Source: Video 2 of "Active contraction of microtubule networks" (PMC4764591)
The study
The authors add Taxol to cell-free, filtered meiotic (CSF-arrested) Xenopus laevis egg extract, so that microtubules assemble and are stabilized, and ask how motor proteins organize them without the complication of microtubule growth and shrinkage. Actin filaments are absent because of Cytochalasin D.

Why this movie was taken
It is part of the basic description, at higher magnification, of microtubules in untreated (no motor inhibitor) extract with 2.5 µM Taxol, loaded in a thin rectangular microfluidic channel (standard size 18 mm long, 1.4 mm wide, 0.125 mm high). It shows one region of a channel. Single grayscale panel; the signal is microtubules, presumably from Alexa-647-labelled tubulin (the label is given for the paper's low-magnification assay, not stated for this movie). There are no cells in the field. The printed clock is minutes:seconds, 00:00 to 05:00, over 151 frames, so about 2 s apart. Scale bar 25 µm.

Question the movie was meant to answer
How are the stabilized microtubules arranged in this region of the channel, and does their arrangement or position change over minutes, and if so how?

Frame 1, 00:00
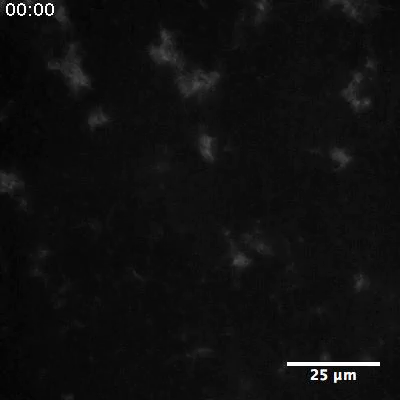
The system is metaphase-arrested frog egg cytoplasm stripped of its cells: soluble tubulin, motors and crosslinkers, with ATP to power them. Taxol drives tubulin into microtubules and stabilizes them, and cytochalasin D removes actin, so large rearrangements should come mainly from motors and crosslinkers, though bulk flow or settling must be kept in mind. In other work on meiotic extract, dynein with NuMA carries and gathers minus ends, Eg5 slides antiparallel microtubules apart, and Taxol microtubules commonly form asters. The experiment asks whether such local activity also moves microtubules over larger distances.

At 00:00 the microtubules are already unevenly distributed. Most of the visible polymer sits in irregular clumps, roughly 4 to 12 µm across, separated by wide, nearly dark extract. The clumps are more numerous in one half of the field, where two nearly touch; elsewhere there are fainter patches and a few thin, curved filaments or small bundles several micrometres long. Clustering has therefore probably begun before filming, although local nucleation could also produce clumps. The frayed edges fit bundled or aster-like assemblies, but individual microtubules and their polarity are unresolved, and out-of-focus polymer may be missed. One frame cannot show whether the clumps are moving, merging or connected.

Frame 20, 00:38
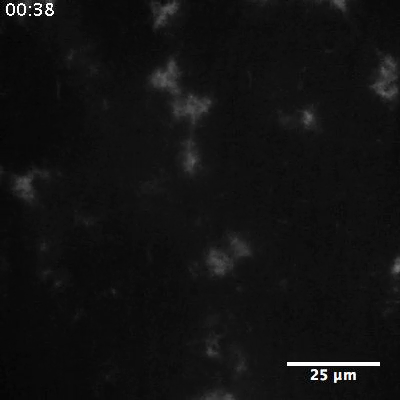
The microtubule clumps are now clearly moving, and their differing directions fit active pulling better than uniform flow or drift. Over 38 s the upper pair travels about 7 µm down the field, while the clump below it moves about 5 µm sideways and down. All three draw somewhat closer, and a faint strand comes to span the gap between the lower two. A clump to their right covers about 14 µm toward them and upward, yet two near the right edge move about 9–10 µm outward, perhaps drawn by assemblies outside the field.

Such strands could mechanically couple clumps, with dynein probably hauling microtubules along their neighbours toward gathered minus ends. Motor identity is not tested here, and nonuniform flow may contribute. The clumps keep recognizable shapes, so they largely travel as cohesive units without fusing yet. Two clumps at upper left progressively fade; because Taxol disfavours disassembly, they probably left the focal plane, although dispersal is possible.

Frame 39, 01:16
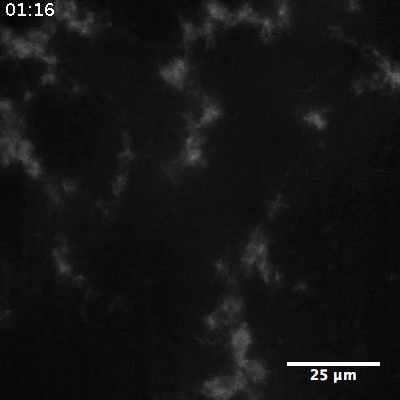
The microtubule clumps are joining into a branched, open network, and much of it is moving inward from the field's borders, as expected if local pulling adds up over larger distances. An assembly near the left border advances roughly 8 µm in 38 s, with more polymer following it in, while the lowest clumps rise by only 3-4 µm but sharpen and brighten, filling the gaps beneath their neighbours to make a chain. On the left, a thin strand and a separate patch meet end to end, rimming a nearly empty space.

The linking is uneven. In the central trio, the lower two clumps draw about 2 µm closer, but the upper two move apart by about 1.5 µm, so the chain is probably under tension from several sides. Dynein gathering minus ends could supply that tension. Much of the visible gain in polymer is arrival from outside the field, probably including other depths, though some new assembly is possible. Clumps on the right initially keep drifting outward, so bulk flow may contribute.

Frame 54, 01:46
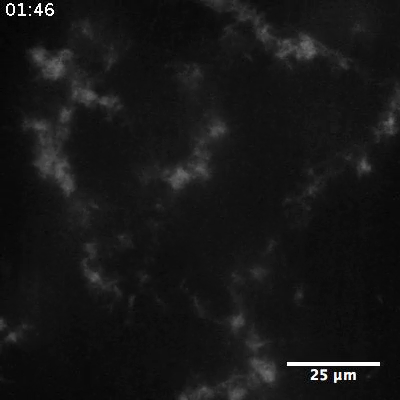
The microtubule network is now drawing together over tens of micrometres, as expected once local contractions are linked. On the left, the connected assemblies advance about 10 µm inward and down in 30 s, holding their arrangement as they go. The central arm shifts only about 4.5 µm, so the gap between the two groups narrows by 7-8 µm; uniform flow would not produce this.

Toward the right, scattered clumps line up by about 01:32 into a nearly continuous diagonal chain, which then thins and fades from its lower part upward. Its middle pieces move about 4-5 µm downward and slightly outward, and the clump at its foot sinks only about 2-3 µm, so the two ends do not separate. The chain has therefore not visibly torn; its polymer has more likely left the plane of focus or been drawn into neighbouring clumps. The upper assembly meanwhile gathers into a dense clump with a tapered strand, consistent with dynein gathering minus ends. The upper central clump drifts about 5 µm and fades as it goes, probably by leaving focus.

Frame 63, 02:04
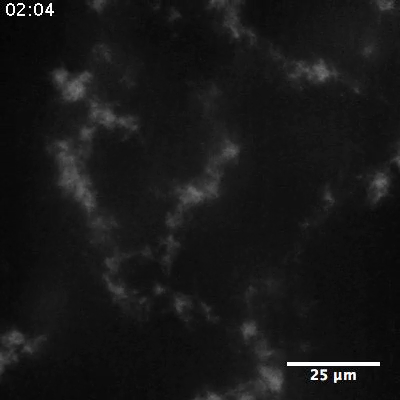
The microtubule network now moves largely as one body while still shrinking internally, which suggests that local contractions have become mechanically coupled and are pulled from beyond the field. Nearly every assembly shifts down and to the right: about 7-8 µm in 18 s on the left and at upper right, about 6 µm in the centre, but only 3-4 µm at the bottom. Uniform drift would not produce that gradient. It brings the left and central assemblies about 3 µm closer and shortens the lower-left to lower-right distance by roughly 9%. Bulk flow could still supply the shared part.

By 01:52 small clumps line up beneath the central assembly, and by 02:04 they form a nearly continuous chain to the lower-left one, almost closing a mesh. Such links could spread dynein-driven pulling, although polymer entering focus probably contributes. The right-hand chain persists as a thin, faint diagonal strand, and its upper and lower parts close by about 3 µm, so it is shortening even as it fades.

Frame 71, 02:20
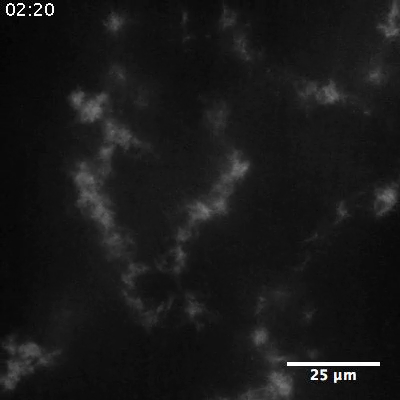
The microtubule network is contracting along both axes of the field while being carried down and to the right, so the relative velocity between assemblies grows with their separation. In 16 s the upper-left assemblies travel about 7-7.5 µm, the central one about 5 µm, and those at the bottom only about 3-3.5 µm. Rightward motion falls off toward the right and downward motion toward the bottom, giving roughly 3-4% shortening across the field and 5% from top to bottom. Simple drift cannot do this, and in-plane flow of incompressible cytoplasm would not converge in both directions, so motor-driven contraction is the better reading, with fluid probably squeezed out through the mesh. Dynein gathering minus ends remains the likely driver, untested here.

The left and central arms approach by about 2-3 µm and keep their general shapes. The strand between the two upper assemblies fades while their spacing stays near 24 µm, so it has probably left focus rather than been stretched thin.

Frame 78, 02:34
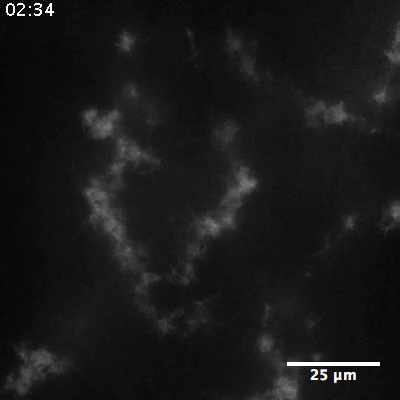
The microtubule network keeps contracting at about the same rate as before, which suggests a sustained internal stress rather than a brief pull. In 14 s the assemblies near the top move about 6-7 µm, the central one about 4.5-5 µm and those at the bottom only about 2 µm. This amounts to roughly 4-5% shortening from top to bottom and 2-3% across. The left and central arms approach by about 1 µm. Their dense parts shorten by about 2.5-3%, less than the network as a whole, so the sparse links carry more of the strain but not all of it.

Shortening also occurs within the small mesh below these arms. Its opening narrows by 1-2 µm as its left side advances faster than its right, while its lower-right clump becomes fainter and more diffuse. At the upper right edge, two assemblies draw about 2 µm closer along a faint strand. Both fit dynein reeling in microtubules through crosslinked bundles, though the motor is inferred. The right-hand diagonal strand fades further while the clumps at its two ends do not move apart, so it is probably leaving focus rather than being stretched.

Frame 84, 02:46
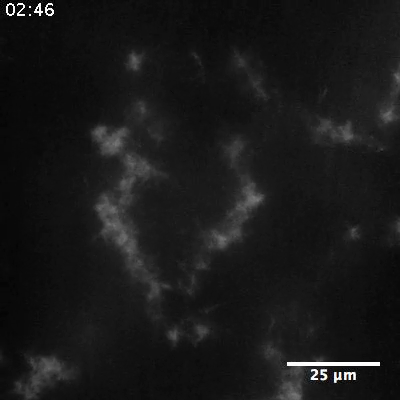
The microtubule network keeps contracting without obvious slowing, so the stress driving it has not yet been balanced by resistance from the denser material. In 12 s the uppermost clump moves nearly 6 µm, the central arm about 4.5 µm and the lower assemblies about 2.5-3.5 µm, still down and to the right. That is roughly 4% shortening from top to bottom. Shortening across the field is smaller and less even, since the upper assemblies shift rightward almost together.

The two clumps at the base of the small mesh draw only about 0.5 µm closer. The right one, which I described as becoming diffuse, is now compact, so it was not dispersing; it may be condensing as dynein gathers minus ends, or returning to focus. The mesh's left strand meanwhile thins, perhaps stretched or leaving the plane. Above the central arm, a patch sharpens and a link to the arm becomes visible, probably because it entered focus, suggesting that some connections lie at other depths.

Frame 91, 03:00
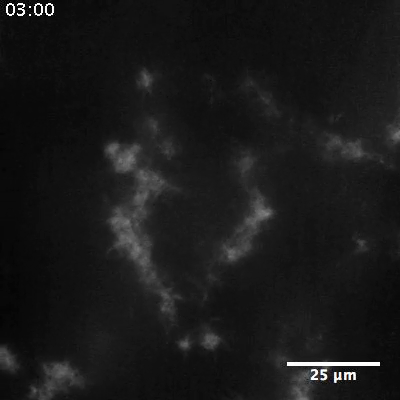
The microtubule network is still contracting, perhaps beginning to slow, as might happen if resistance grows while the links shorten. In 14 s the uppermost clump moves about 5.5-6 µm, the left and central arms about 5 µm and the clumps below the small mesh about 3.5 µm, still down and to the right. That is roughly 4% shortening from top to bottom and 2-3% across. The top clump's speed falls from nearly 0.5 to 0.4 µm/s, too small a drop to call a trend. A new assembly enters at the lower left edge, so inward transport extends beyond the field.

The left arm's lower tip closes on the base clump by about 1 µm, and the right base clump becomes rounder and denser, consistent with dynein gathering minus ends. The central arm's lower tail fades although its end comes about 1 µm nearer that clump. Simple stretching is therefore unlikely; the tail has probably left focus or been drawn into neighbouring polymer.

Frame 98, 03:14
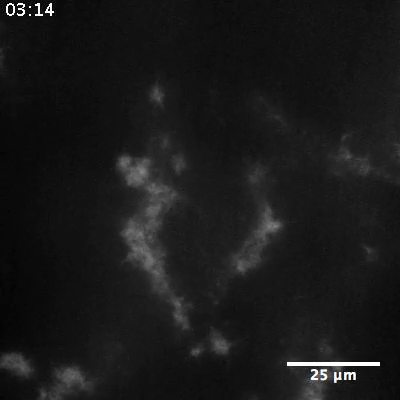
The microtubule network continues to contract while being carried down and to the right, and the shortening per unit length has barely changed even though assemblies move slightly slower. In 14 s the uppermost clump travels about 5 µm, the left arm 4.5 µm, the central arm 4 µm and the base clumps roughly 3-4 µm, giving about 3% shortening from top to bottom and 1-2% across. I suggested that growing resistance might be slowing it; part of the speed loss is simply expected as the distances being contracted shrink.

Links also shorten locally. The left arm's tip and the small base clump approach by nearly 1 µm, as do the two base clumps. At upper right, a small strand moves about 2 µm toward a clump and joins it, as dynein hauling microtubules along neighbours would do, though the motor is untested here. Faint polymer appears at the upper left edge, so inward transport persists. The central arm's tail and upper patch fade, probably leaving focus.

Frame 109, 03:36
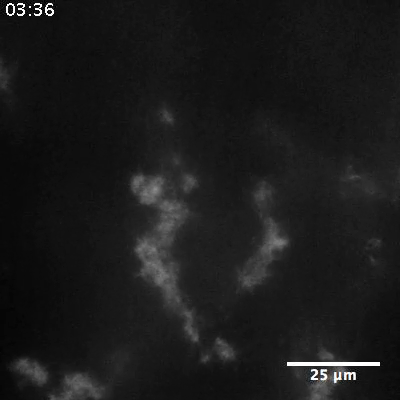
The microtubule network keeps contracting even as its shared travel slows, which separates internal shortening from any common drift. In 22 s the uppermost clump moves about 6 µm, the left arm 4.5-6 µm, the central arm about 4.5 µm and the base clumps only 2-3 µm. The base clumps have roughly halved their speed, yet the network shortens by about 6% from top to bottom, at least as fast per unit length as before, and the left and central arms close by about 2 µm. A sustained, internally generated stress explains this better than bulk flow.

The left arm's tip nears the small base clump by nearly 2 µm, and the arm itself shortens by roughly 4%, so strain is probably not confined to sparse links. Dynein gathering minus ends would do this, though it is untested here. The patch above the central arm, which I described as fading, sharpens again with its connection intact, supporting a focus change. The upper-right assemblies fade, probably for the same reason, while more polymer enters at upper left.

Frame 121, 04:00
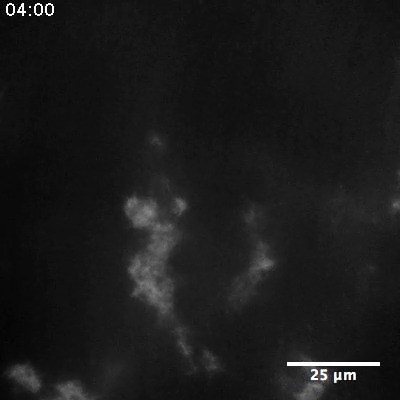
The microtubule network keeps contracting even though its shared sideways travel has reversed, further separating internal shortening from common drift. Rightward motion stalls by about 03:44, then the arms and base clumps shift left while descending steadily. The left arm moves about 2 µm left, the central arm about 3 µm and the base clump about 3.5 µm, so these parts draw together and the two arms close by nearly 2 µm. From the uppermost clump to the base clump, the network shortens by roughly 5-6% in 24 s, much as before. The reversal could reflect a changed balance of pulls from outside the field, bulk flow or movement of the whole sample; these frames cannot tell which.

The left arm's tip and the base clumps draw about 1.5-2 µm closer, again consistent with dynein gathering minus ends, untested here. A new clump enters at the right edge. The arm's lower strand and central arm dim, probably leaving focus, although the strand may be thinning under tension.

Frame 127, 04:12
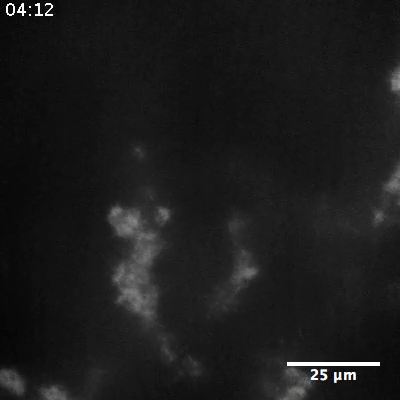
The microtubule network keeps shortening from top to bottom, but its sideways motion is now almost entirely shared and getting faster. The uppermost clump, both arms, the base clump and a clump near the right edge all shift left by about 4-4.5 µm in 12 s, covering more in the second half of the interval. Because the gap between the arms barely changes, this leftward travel need not come from contraction within the visible network. Stronger pulling from outside the field or bulk flow could produce it.

Downward motion still declines with position, from about 3 µm for the uppermost clump to 1.5 µm for the base clump, a shortening of 2-3%. Internal stress, probably from dynein clustering minus ends, therefore seems to persist along that axis. The left arm keeps its shape and its tip scarcely nears the base clump. Denser assemblies enter at the right edge, moving with the rest, so their arrival reflects transport rather than new polymer.

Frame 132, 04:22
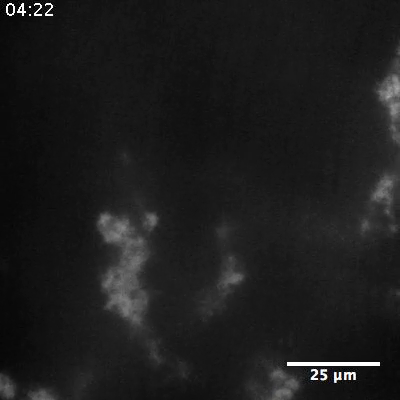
The microtubule network keeps shortening from top to bottom while being carried left. The shared leftward motion, about 3-3.5 µm in 10 s, runs at roughly the earlier rate, so the speeding up I noted has not clearly continued. Downward motion still depends on position: 1.5-2 µm for the arms, just under 1 µm for the base clump and almost none for the lowest clumps. That is about 2% shortening, so internal stress, probably from dynein clustering minus ends, persists while other pulls, bulk flow or sample movement set the sideways travel. The assembly entering at upper right also descends, but too little of it is in view to measure.

The central arm moves slightly farther left than the left arm, perhaps closing their gap by about 0.5 µm. On the right, dense clumps joined by thinner polymer arrive together, suggesting that the connected network extends beyond the field. The uppermost clump fades as it moves, probably leaving focus, since Taxol disfavours disassembly.

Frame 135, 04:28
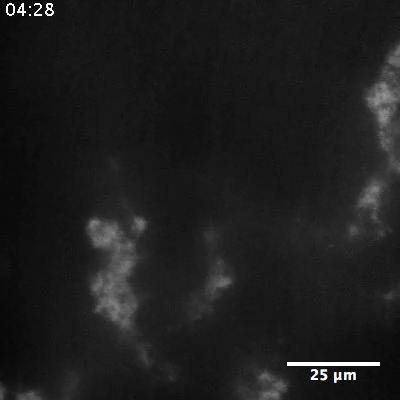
The microtubule network is carried left faster while its top-to-bottom shortening continues at about the same rate, so the two motions still look separable. Nearly every assembly moves about 3 µm left in 6 s, roughly 0.5 µm/s against the previous 0.3-0.4, so the speeding up that had seemed to stall has resumed. The gap between the arms hardly changes, which fits bulk flow or a stronger pull on the network from outside the field better than contraction between the arms.

Downward motion remains graded: about 2 µm for the upper-right assembly, 1-1.2 µm for the arms, just under 1 µm for the base clump and about 0.4 µm for the lowest clump. That is roughly 2% shortening, consistent with sustained stress from dynein clustering minus ends, untested here. On the right, the upper assembly's thin tail comes into view reaching toward the clump below, and the two close by about 0.5 µm, so they are probably linked.

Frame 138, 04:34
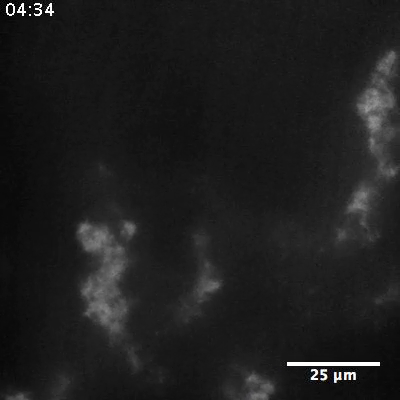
The microtubule network is still being carried left and shortening from top to bottom, but the leftward travel is no longer gaining speed. Both arms move about 3 µm left in 6 s at a steady pace, near 0.5 µm/s, and their gap hardly changes, so this motion still fits bulk flow or a shared pull from outside the field.

Downward motion remains graded: nearly 2 µm for the upper-right assembly, just over 1 µm for the arms and about 0.4 µm for the lowest clump. That is again roughly 2% shortening, as sustained minus-end clustering by dynein would give, though the motor is untested here.

The upper-right assembly is now almost wholly in view as an elongated, branched mass about 30 µm long. Its tail ends in a small knot offset from the clump below, with only faint polymer between, and their separation barely changes. The link I called probable is therefore not confirmed, although the two travel together.

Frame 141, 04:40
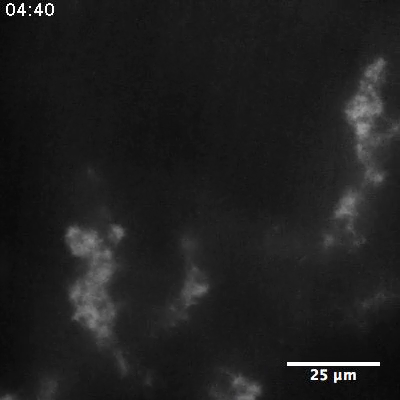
The microtubule network keeps shortening from top to bottom at an unchanged rate while a steady shared motion carries it left. Both arms, the upper-right assembly and the clump below it all travel about 3.2 µm left in 6 s, still near 0.5 µm/s, and the gap between the arms does not measurably change. Bulk flow, movement of the whole sample or a pull from outside the field therefore remains the likely cause of the sideways travel.

Descent is still graded: about 1.7 µm for the top of the upper-right assembly, just over 1 µm for the arms and about 0.6 µm for the lowest clumps. That is again about 1.5% shortening, consistent with sustained stress from dynein clustering minus ends, though the motor is untested here. The dense assemblies keep their outlines but are not rigid: the upper-right one itself shortens by about 1%, much like the network around it.

A thin side branch of the upper-right assembly comes into view, extending past the field's edge, and faint polymer continues to enter below it. This supports a network that extends farther right, but does not show that the branch carries tension.

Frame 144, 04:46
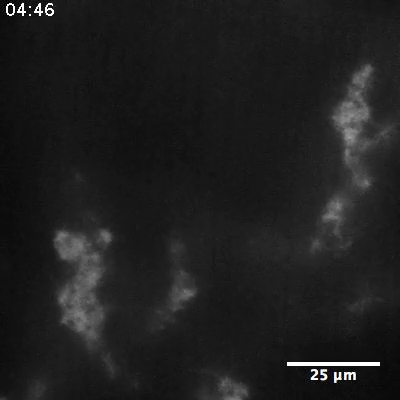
The microtubule network continues its two motions with little change: a shared leftward travel and a graded descent that shortens it from top to bottom. Both arms, the upper-right assembly and the clump below it again move about 3.1-3.3 µm left in 6 s, and the arms' gap stays constant within measurement, so bulk flow, sample movement or a pull from outside the field remains the likely cause.

The upper-right assembly's top descends about 1.7 µm, the arms 1-1.2 µm and the lowest clumps about 0.6 µm. This is between 1 and 2% shortening, too close to the previous values to show slowing. Sustained minus-end clustering by dynein could supply the stress, though the motor is untested here.

The arms look unchanged over 6 s, but that is too short to call them inert: the upper left arm has lost about a quarter of its length since 02:20, so dense assemblies also remodel, only slowly. More of the upper-right assembly's side branch enters view as a straight, thin strand that fades near the field's edge. It may end there or leave focus, so its connection to anything beyond remains unproven.

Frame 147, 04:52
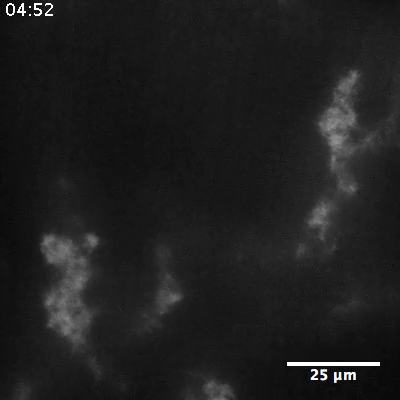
The microtubule network keeps up both motions. Both arms and the upper-right assembly move about 3.6-3.8 µm left in 6 s, near 0.6 µm/s. They advance less in the middle 2 s than before or after, but the whole field does so together while its descent stays smooth, so this unevenness is probably jitter of the sample rather than a change in pulling. It also makes the slight gain in speed over the previous interval uncertain. The spacing between the arms hardly changes, so a cause shared by the field still fits better than contraction between them.

Descent is about 1.7 µm for the upper-right assembly, 1.0-1.4 µm for the arms and 0.6 µm for the base clump. This is between 1 and 2% shortening, compatible with continued dynein-driven minus-end clustering but too small to show a change in rate.

The upper-right assembly's side branch, which I said might end near the edge, now continues to it and meets faint polymer rising along the border. This strengthens the case that the network extends farther right, though it does not show tension in the branch.

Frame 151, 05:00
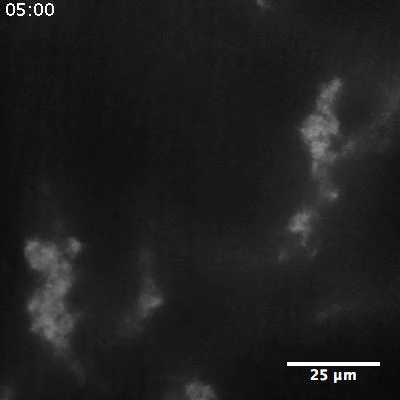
The microtubule network ends the movie still contracting from top to bottom while a shared motion carries it left. In 8 s both arms and the upper-right assembly travel about 4.5-5 µm left. The leftward advance is uneven but simultaneous, while the descent stays smooth; irregular frame timing would disturb both, so the unevenness is probably jitter or flow along that axis rather than separate local events. The central arm gains perhaps 0.5 µm on the left arm.

The upper-right assembly's top descends about 2 µm, the arms about 1.2-1.4 µm and the base clump about 0.7 µm, shortening the field by nearly 2%. Distances between the same landmarks now shrink by about 0.15-0.2% per second, against 0.25-0.35% near 02:20, so the contraction has slowed without stopping. A clump newly entering at the top edge moves down and left too, so inward transport extends above the field. The side branch becomes diffuse as polymer along the right border broadens, probably through a focus change.

Over five minutes, scattered clumps have become fewer, larger assemblies in view, from 14 patches averaging about 30 µm² to 7 averaging about 200 µm², though arrivals and departures contribute. Sustained minus-end clustering by dynein would explain the contraction, but this movie neither tests the motor nor shows an endpoint.

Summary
In this cell-free cytoplasm, Taxol keeps microtubules assembled, so motors and crosslinkers can rearrange lasting polymer. At 00:00 the microtubules already form separate, irregular clumps. By 00:38 these move in different directions, and by about 01:16 many are joined into an open, branched network. Most links shorten; one early link stretches slightly and others fade, mostly without their ends separating, so they have probably left focus.

From about 01:46 the assemblies move coherently. Upper ones descend faster than lower ones, so the network shortens while it travels. Between 02:20 and 05:00 the left and central arms approach from about 39 to 29 µm, and the dense arms themselves shorten by about a quarter. Sideways travel reverses from right to left near 03:44, yet top-to-bottom shortening persists to 05:00, slowing from about 0.25-0.35 to 0.15-0.2% per second. By then the field holds a few compact masses separated by nearly empty extract, partly because material has entered and left. Dynein gathering minus ends is the probable driver. In work with purified proteins, dynein, dynactin and NuMA carry minus ends to other minus ends (PMC11812572), but the motor is not tested here.

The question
The stabilized microtubules form clumps that link into a sparse, branched network, and both arrangement and position change over minutes. The network contracts unevenly while being transported: compare the scattered clumps at 00:00, the linked arms at 02:20, and the closer, denser arms at 03:36, 04:28 and 05:00. Position-dependent descent and the narrowing gap between arms argue against uniform drift alone. A low-magnification movie from the same study shows the channel-wide network narrowing at up to about 0.4% per second, so the shared descent here may be this region's part in that larger contraction.

The movie answers clearly that rearrangement occurs, but only partly how. One focal plane cannot exclude some bulk flow or movement in depth, and individual microtubules and polarity are unresolved. It does not identify the motor, show the whole channel or reach an endpoint.

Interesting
1. Shared sideways motion reverses near 03:44 while shortening continues. Distant contracting regions may compete in pulling this one, fluid flow may change, or the whole sample may move; sideways steps jitter together across the field while descent stays smooth, which favours some sample movement. I am confident of the reversal, not its cause. Passive tracer beads, marks fixed to the channel and whole-channel imaging could separate these.

2. Dense assemblies contract too, only more slowly. The upper left arm, from its top clump to its bend, shortens from about 23 µm (02:20) to 17 µm (05:00) and is still shortening at the end, and the upper-right assembly loses about 6% of its length in its last 26 s. The slowing is shared by the whole network, so it gives no sign that dense parts alone have reached a packing limit. Confidence is moderate, because tilt could mimic some of this. Three-dimensional imaging of local density and strain, continued to the endpoint, would test whether contraction stops at a set density.

3. Independent clump motion gives way to coordinated motion as links appear, between about 00:38 and 02:04. The scatter of clump velocities around a smooth contracting flow falls from about 0.11 µm/s in the first 38 s to 0.02-0.04 µm/s by 01:46-02:04. Connectivity may have to pass a threshold before local forces add up over distance. Confidence is good for the sequence, low for causation. Cutting links with a laser, or varying microtubule density, and measuring how motions correlate with distance would test this; inhibiting dynein would separately test the driver.

